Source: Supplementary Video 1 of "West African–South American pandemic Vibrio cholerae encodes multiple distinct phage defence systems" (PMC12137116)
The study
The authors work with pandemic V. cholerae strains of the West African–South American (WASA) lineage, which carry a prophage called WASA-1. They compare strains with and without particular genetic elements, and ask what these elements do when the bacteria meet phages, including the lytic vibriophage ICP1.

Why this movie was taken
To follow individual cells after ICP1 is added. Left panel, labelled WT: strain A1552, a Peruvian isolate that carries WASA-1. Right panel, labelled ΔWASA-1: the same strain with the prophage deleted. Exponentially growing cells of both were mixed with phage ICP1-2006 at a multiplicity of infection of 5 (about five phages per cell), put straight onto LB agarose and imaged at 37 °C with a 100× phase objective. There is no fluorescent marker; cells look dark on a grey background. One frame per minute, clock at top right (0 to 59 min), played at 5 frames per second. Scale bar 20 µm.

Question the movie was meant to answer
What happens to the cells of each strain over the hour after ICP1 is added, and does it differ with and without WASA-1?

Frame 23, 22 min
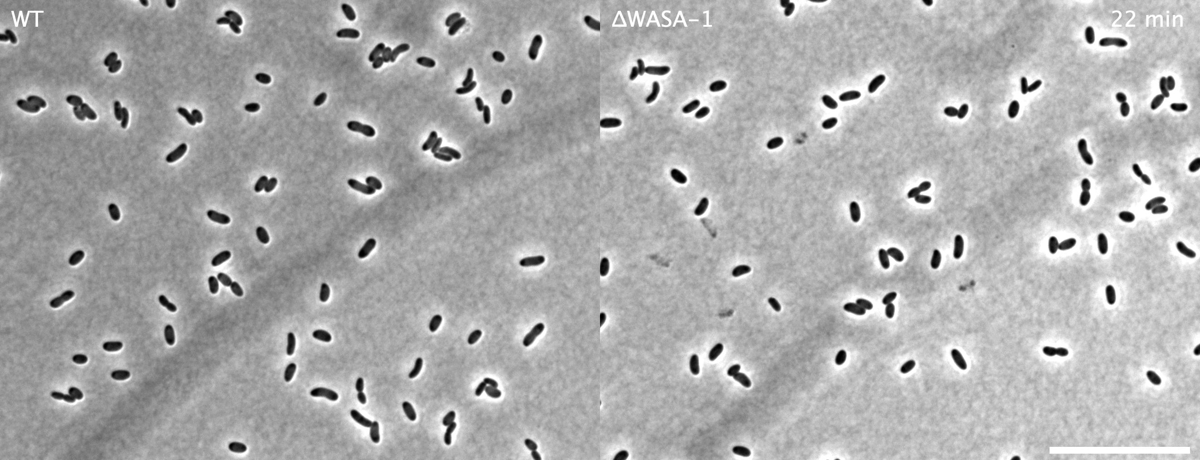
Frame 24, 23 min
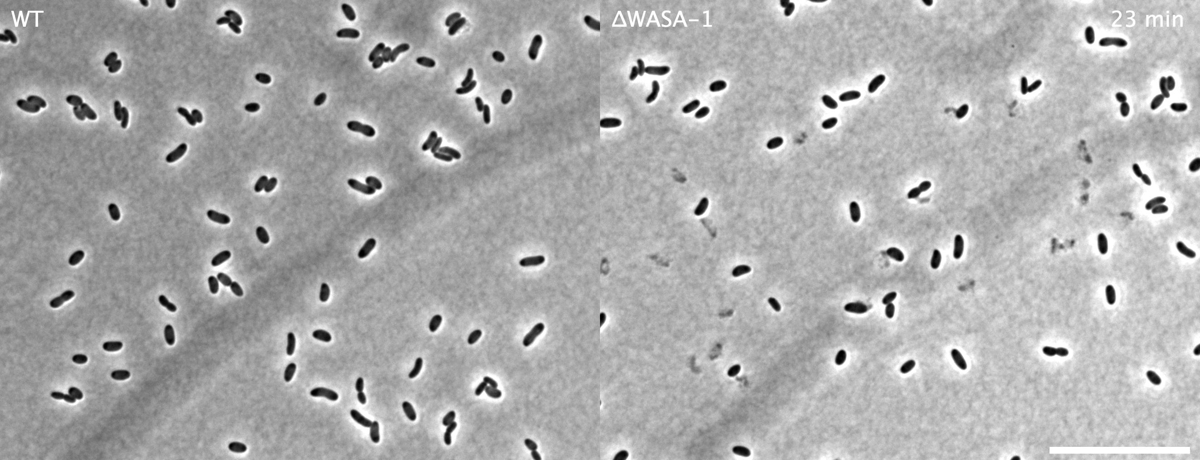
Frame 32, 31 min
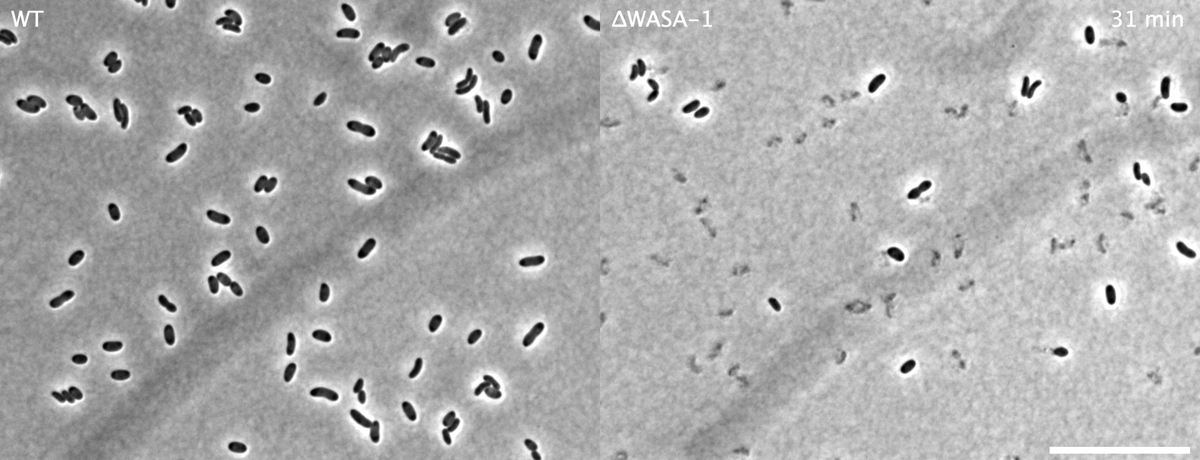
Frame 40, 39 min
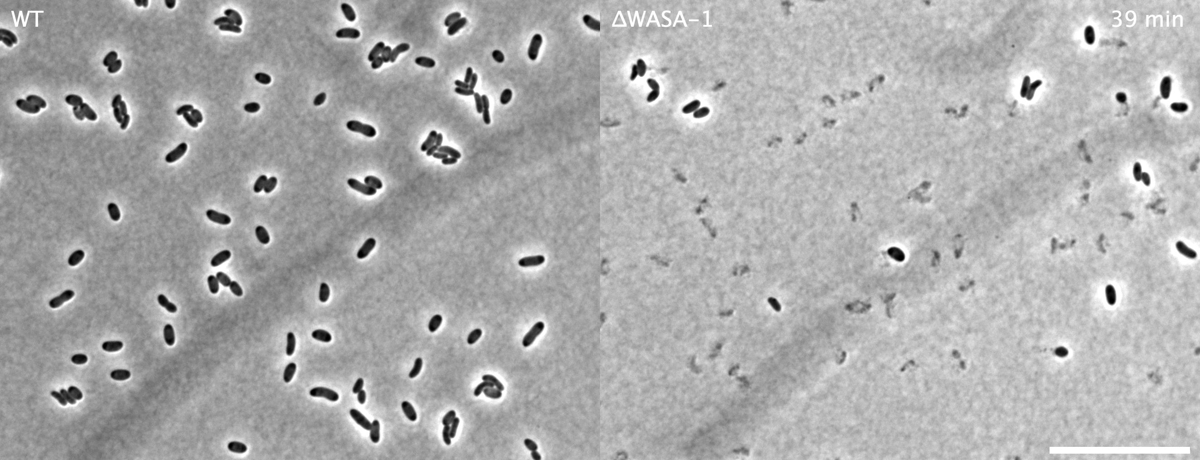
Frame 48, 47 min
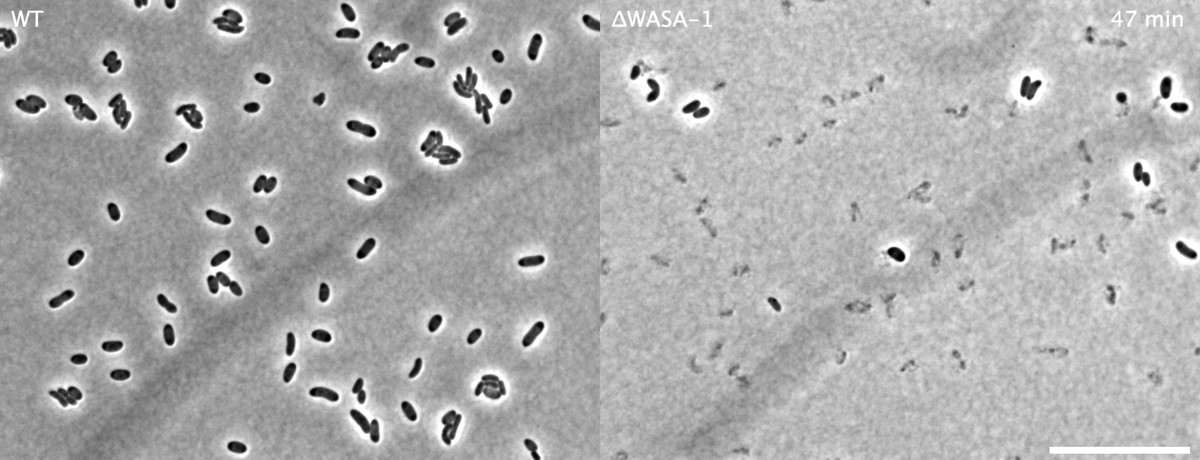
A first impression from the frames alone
Delayed lysis is clustered in space: late and surviving infected cells sit in two local neighbourhoods. Seen: by 26 min most of the left and centre of the field is ghosts, while the upper-left group is almost entirely intact. At 59 min all five dense cells lie in the upper-left and upper-right groups. Most had been plump since about 16 min, so they look infected. If each cell ran an independent lysis clock, late cells should be scattered. Inference: local conditions may set the delay, for example lysis inhibition by virions from close neighbours, later adsorption inside groups, or inherited similarity between relatives. The number of late cells is small, so chance is possible.

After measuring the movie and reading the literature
Late-bursting infected cells sit loosely near each other
In one field of 72 cholera bacteria attacked by a virus, cells within about 11 micrometres of each other burst at somewhat similar times, but the late ones mix cells infected late with cells whose bursting was long delayed, and this one field cannot show that the neighbourhood sets the delay.

The test that would settle this, more fields, cannot be run: the paper offers one ICP1/ΔWASA-1 movie, and its supplementary figure is the same field. What follows is about 72 cells.

When ICP1 meets V. cholerae lacking WASA-1, most cells swell and burst in a sharp wave: 51 of 72 lysed by 27 min, 16 between 28 and 58 min, and 5 were intact at 59 min. The reader's corners are real as description. They hold 18 cells, yet 10 of the 14 lysing at or after 45 min and all 5 survivors. Lysis times of cells within about 11 µm are more alike than chance (Moran's I 0.39 and 0.26; p=0.0004 and 0.0014). But the corners were picked after looking. Corrected for that, clustering of the 14 is p=0.013-0.048 by cell and about 0.08 once sisters and touching cells count once; the grouped Moran test ranges from 0.014 to 0.19 with scoring. The 21 cells lysing after 27 min are not clustered.

The late cells are not one population. Eight were not swollen at 15 min, and all eight lysed at or after 40 min or survived, against 8 of 64 swollen cells. Seven late cells began swelling at 22-40 min, and six of these were lost 12-22 min later, a normal delay. I infer second-cycle infection. Ten others waited at least 30 min after swelling, or, like cell 6, swelled at 22 min and never burst (that cell is in both counts). All five survivors are among these ten, so late infection does not explain them. Lysis inhibition, known for ICP1 in liquid (PMC7182436), fits but is untested here.

Does locality set the delay? Evidence is split. For: 7 of 10 long-delayed cells are in the corners, and the 8 longest are weakly clustered even with kin collapsed (p=0.033, 0.040). Against: the corner-corrected scan gives p=0.08-0.15, and long-delayed cells have no excess of neighbours that burst early (3 of 10 against 36 of 62); burst-neighbour number does not predict lysis. Early-swelling cells still show some shared timing. I therefore score the interpretation as undecidable.

The Bas24 movie shows only weak autocorrelation. The paper shows one late ΔWASA-1 cell in Fig. 2b, and the rest in Supplementary Fig. 1b, but its text says only lysis within about 20 min.

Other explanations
Local lysis inhibition by neighbours' virions (about 20%). For: ICP1 is known to show lysis inhibition on superinfection (PMC7182436); cells 9a, 17, 53 outlast touching partners by 26-36 min; weak clustering of 8 cells with delay of 38 min or more. Against: only 3 of 10 long-delayed cells have a neighbour within 7.1 µm that burst by 24 min, versus 36 of 62 others, the opposite direction (p=0.17); number of burst neighbours does not predict lysis among 34 cells intact after 24 min (|rho|<=0.05, or <=0.16 in the swollen 22). Not excluded: virions from farther away, or extra phage adsorbed before imaging.
Chance alone (about 10%): 5 survivors are 4 independent units and corrected scans on groups are p=0.03-0.26. Against: ungrouped Moran p=0.0004.
Uneven phage delivery over the pad (about 5%): for, a y-trend in lysis time (rho -0.33 cells, p=0.004; -0.28 groups, p=0.035); against, WT escape cells are not clustered (7 growers of about 50 objects, p>=0.25; low power).
Inherited similarity of sisters (part of the main reading, low power): late infection (8 cells) is clustered by cell (p=0.006) but not when kin are collapsed (6 units, p=0.24); contact was used as a stand-in for kinship, lineages were not known.
Crowding: density does not predict lysis time (rho 0.12, p=0.32).
Imaging artefact (about 5%): bursts are abrupt and plain on strips; width errors at contacts could shift single onsets.

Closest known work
PMC7182436 (opened), nearest: ICP1 lysis inhibition; at MOI 1 early lysis at 20 min then stable optical density, superinfection delays lysis, visible lysis at about 90 min at MOI 5. Same phage and delay; bulk liquid, no positions in the passages read. New here: only per-cell timing, swelling onset and position in one field of 72 cells. PMC6832632 (opened, passages): review proposing that cells in the same clump as a burst are more likely to be superinfected and lysis-inhibited; T-even model. PMC11257392 (opened, passages): spatial model of lysis inhibition in plaques. PMC3386622 (opened, passages): phages preferentially acquire cells of the same arrangement; theory. PMC13371907 (abstract only): lysis-time heterogeneity inferred from populations of a cyanophage.

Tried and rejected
Label 'after 27 min' (21 cells): not clustered. Number of burst neighbours as a cause of delay: null; early-burst neighbour within 7.1 µm: 3/10 versus 36/62, opposite direction, p=0.17. Density and starting size: null. WT escape cells as a map of phage-poor patches: null, 7 growers only. Delay as rank: not clustered. My first reading, that late infection explains the late corner cells, was narrowed: all 5 survivors are long-delayed.

